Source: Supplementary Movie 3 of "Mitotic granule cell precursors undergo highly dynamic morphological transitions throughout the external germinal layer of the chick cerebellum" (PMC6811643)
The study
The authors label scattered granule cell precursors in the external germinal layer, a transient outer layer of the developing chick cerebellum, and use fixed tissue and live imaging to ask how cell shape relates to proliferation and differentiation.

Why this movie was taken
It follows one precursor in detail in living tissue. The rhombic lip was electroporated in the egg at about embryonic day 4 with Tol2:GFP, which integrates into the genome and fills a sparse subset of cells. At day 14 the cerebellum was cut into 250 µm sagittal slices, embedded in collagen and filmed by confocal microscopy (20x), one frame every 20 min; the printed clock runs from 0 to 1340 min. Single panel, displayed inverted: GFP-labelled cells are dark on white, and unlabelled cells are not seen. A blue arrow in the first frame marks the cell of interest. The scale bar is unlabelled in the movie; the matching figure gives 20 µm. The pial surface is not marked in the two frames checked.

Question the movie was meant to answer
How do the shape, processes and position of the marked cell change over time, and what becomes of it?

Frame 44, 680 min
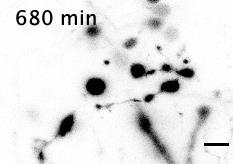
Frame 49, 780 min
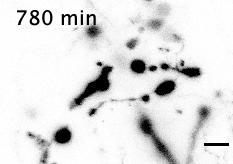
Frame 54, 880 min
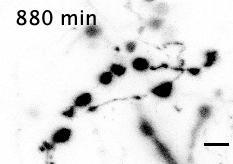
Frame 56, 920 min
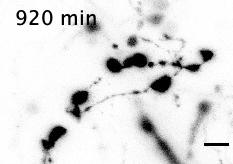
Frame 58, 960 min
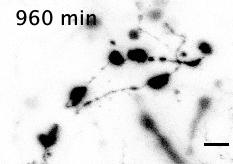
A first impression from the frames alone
Daughters leave along the parent's former axis although the cell split obliquely to it. The precursor becomes a process-free sphere, then two lobes at roughly 60° to its migration axis (720 min). By 780–840 min the pair has turned onto the old axis as a nearly mirror-image chain: swelling, body, body, swelling. One daughter heads where the parent's last leading process lay. The other heads back toward the side of the stout process that the parent withdrew by about 100 min. Direction therefore seems to be restored after division, not set by the cleavage plane. An external fibre track, a retained fine thread (faint specks remain on that side during rounding) or centrosomes placed at opposite poles could each do this. With one division, chance alignment remains possible.

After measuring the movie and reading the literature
Dividing brain precursor's daughters swing onto parent's line
In one living chick cerebellum slice, a precursor rounded up and split at a slant, and within two hours its two daughters had turned and moved apart along the line their parent had lain on; this was clear in one of three divisions that could be measured, and its cause is untested.

What cannot be shown comes first. The cause is untested: no fibre, glia, centrosome or membrane label exists in these movies. As a rule the finding fails its first check: return to the parental axis is clear in 1 of 3 measurable divisions. Movie 1 turns but overshoots. Movie 2's arrowed cell keeps its cleavage direction. A fourth division is unreadable.

The single event is real. For the last three to four hours before mitosis the marked precursor lies at 41-50 degrees in most frames, having earlier been nearer 60-65. It is round at 640-700 min and first shows two lobes at 165 degrees at 720 min, about 60 degrees away. The outline reads 3 degrees at 740, 10-18 at 760 and 43-44 at 780; the bodies lag, at about 27 degrees at 780 and 43 at 840. New processes thus point along the old line before the bodies do. Traction by outgrowth is a natural inference, not an observation.

Why that line? A neighbour below sits on it and a dim third cell had just left along it at about 39 degrees; the drawn pia runs at about 35. A local corridor used by parent and daughters is my best explanation, at only 40%. When tested, the wider idea of a tissue axis did poorly: 2 of 6 other labelled bodies lie within 15 degrees of 45, and faint local texture during rounding peaks at 60-100 degrees.

A speck on the old leading side persists in all six frames from 640 to 740 min, and the south-west process emerges there. It supports a retained remnant at one of two exits. Yet the neighbour's withdrawing process had just touched that spot, and the authors found no processes on fixed anaphase or telophase cells.

The first reader missed a later north-east thread at 580-620 min, traced by the authors as the parent's own.

The paper shows this cell in Fig. 4, reports opposite exits in most divisions as data not shown, and draws division along the tangential axis in Fig. 7. It does not state the oblique split, the turn or the parental comparison. Its parallel label fits the pair better after turning than at first separation, and its daughter colours probably swap between panels G and H.

The nearest outside work concerns spindles recovering the interphase axis in cultured cells and fixed division planes in mouse granule progenitors. What remains new is one timed turn in one cell. Parental, cleavage and exit axes across the authors' unshown divisions would decide it.

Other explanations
1) Retained thread or adhesion at one old pole: ~20%. For: the persistent speck and the process emerging through it. Against: one side only; no continuous thread; may be residue of the neighbour's trailing process, which reached this place at 640 min and withdrew; 0 of 2 other movies gives an equivalent speck that is clearly the dividing cell's own; and the paper's fixed series has no process on any anaphase or telophase cell (Fig. 3F, n = 154 across stages), although that scoring might miss threads. 2) Chance: ~25%. About 7% for a match within 6 deg (6/90), but the finding was selected, and 1 of 3 clear cases is weak. 3) Internal polarity such as centrosomes: ~8%; needs a reporter, not available. 4) Projection of a pair tilted in depth: ~7%; smooth intermediate angles argue against it, no z data to exclude it.

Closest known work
Nearest: PMC6811643 (source, opened), same event and opposite exits. What is left as new is only the timed turn from an oblique split to the parental line, in one cell. PMC7521479 (opened, passages): cultured cells align the spindle to the interphase axis despite rounding; here the first visible split is oblique and the daughters align afterwards. PMC4571082 (opened, passages): fixed mouse granule progenitors, anaphase plane relative to pia; no live daughters or parental axis. PMC7619237 (opened, passages): migrating endothelial and neural crest cells keep their shape in mitosis; here the cell rounds. PMC5702049 (search abstract only): organoid sisters separate after cytokinesis with basal tethering. No report of granule precursor daughters turning onto the parent's axis in ten searches, which cover only open papers' titles and abstracts.

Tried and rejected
A general tissue axis: not supported, 2 of 6 other bodies. Fibre texture: no peak at 40-60 deg while the cell is round; 42-47 local weights are 0.10 (40-60), 0.21 (60-80), 0.19 (80-100). Before rounding (400-620 min) it is 0.21 (40-60) and 0.28 (60-80), and 25% of the area is masked, with cell halos likely contributing; a synthetic 45 deg line returned 45. Duplicate frames and drift: do not explain the turn. Thresholds: three agree for round and paired frames. A check's annulus means did not isolate the speck; radial-median subtraction did, and also picked up the visible new processes. Movie 1 specks (184-190 and ~221-227 deg) predate rounding and look like neighbours. A 2-px spot at 22 deg in one Movie 1 frame lies near its parent's process but does not persist. Movie 2 specks come from crowded neighbours.

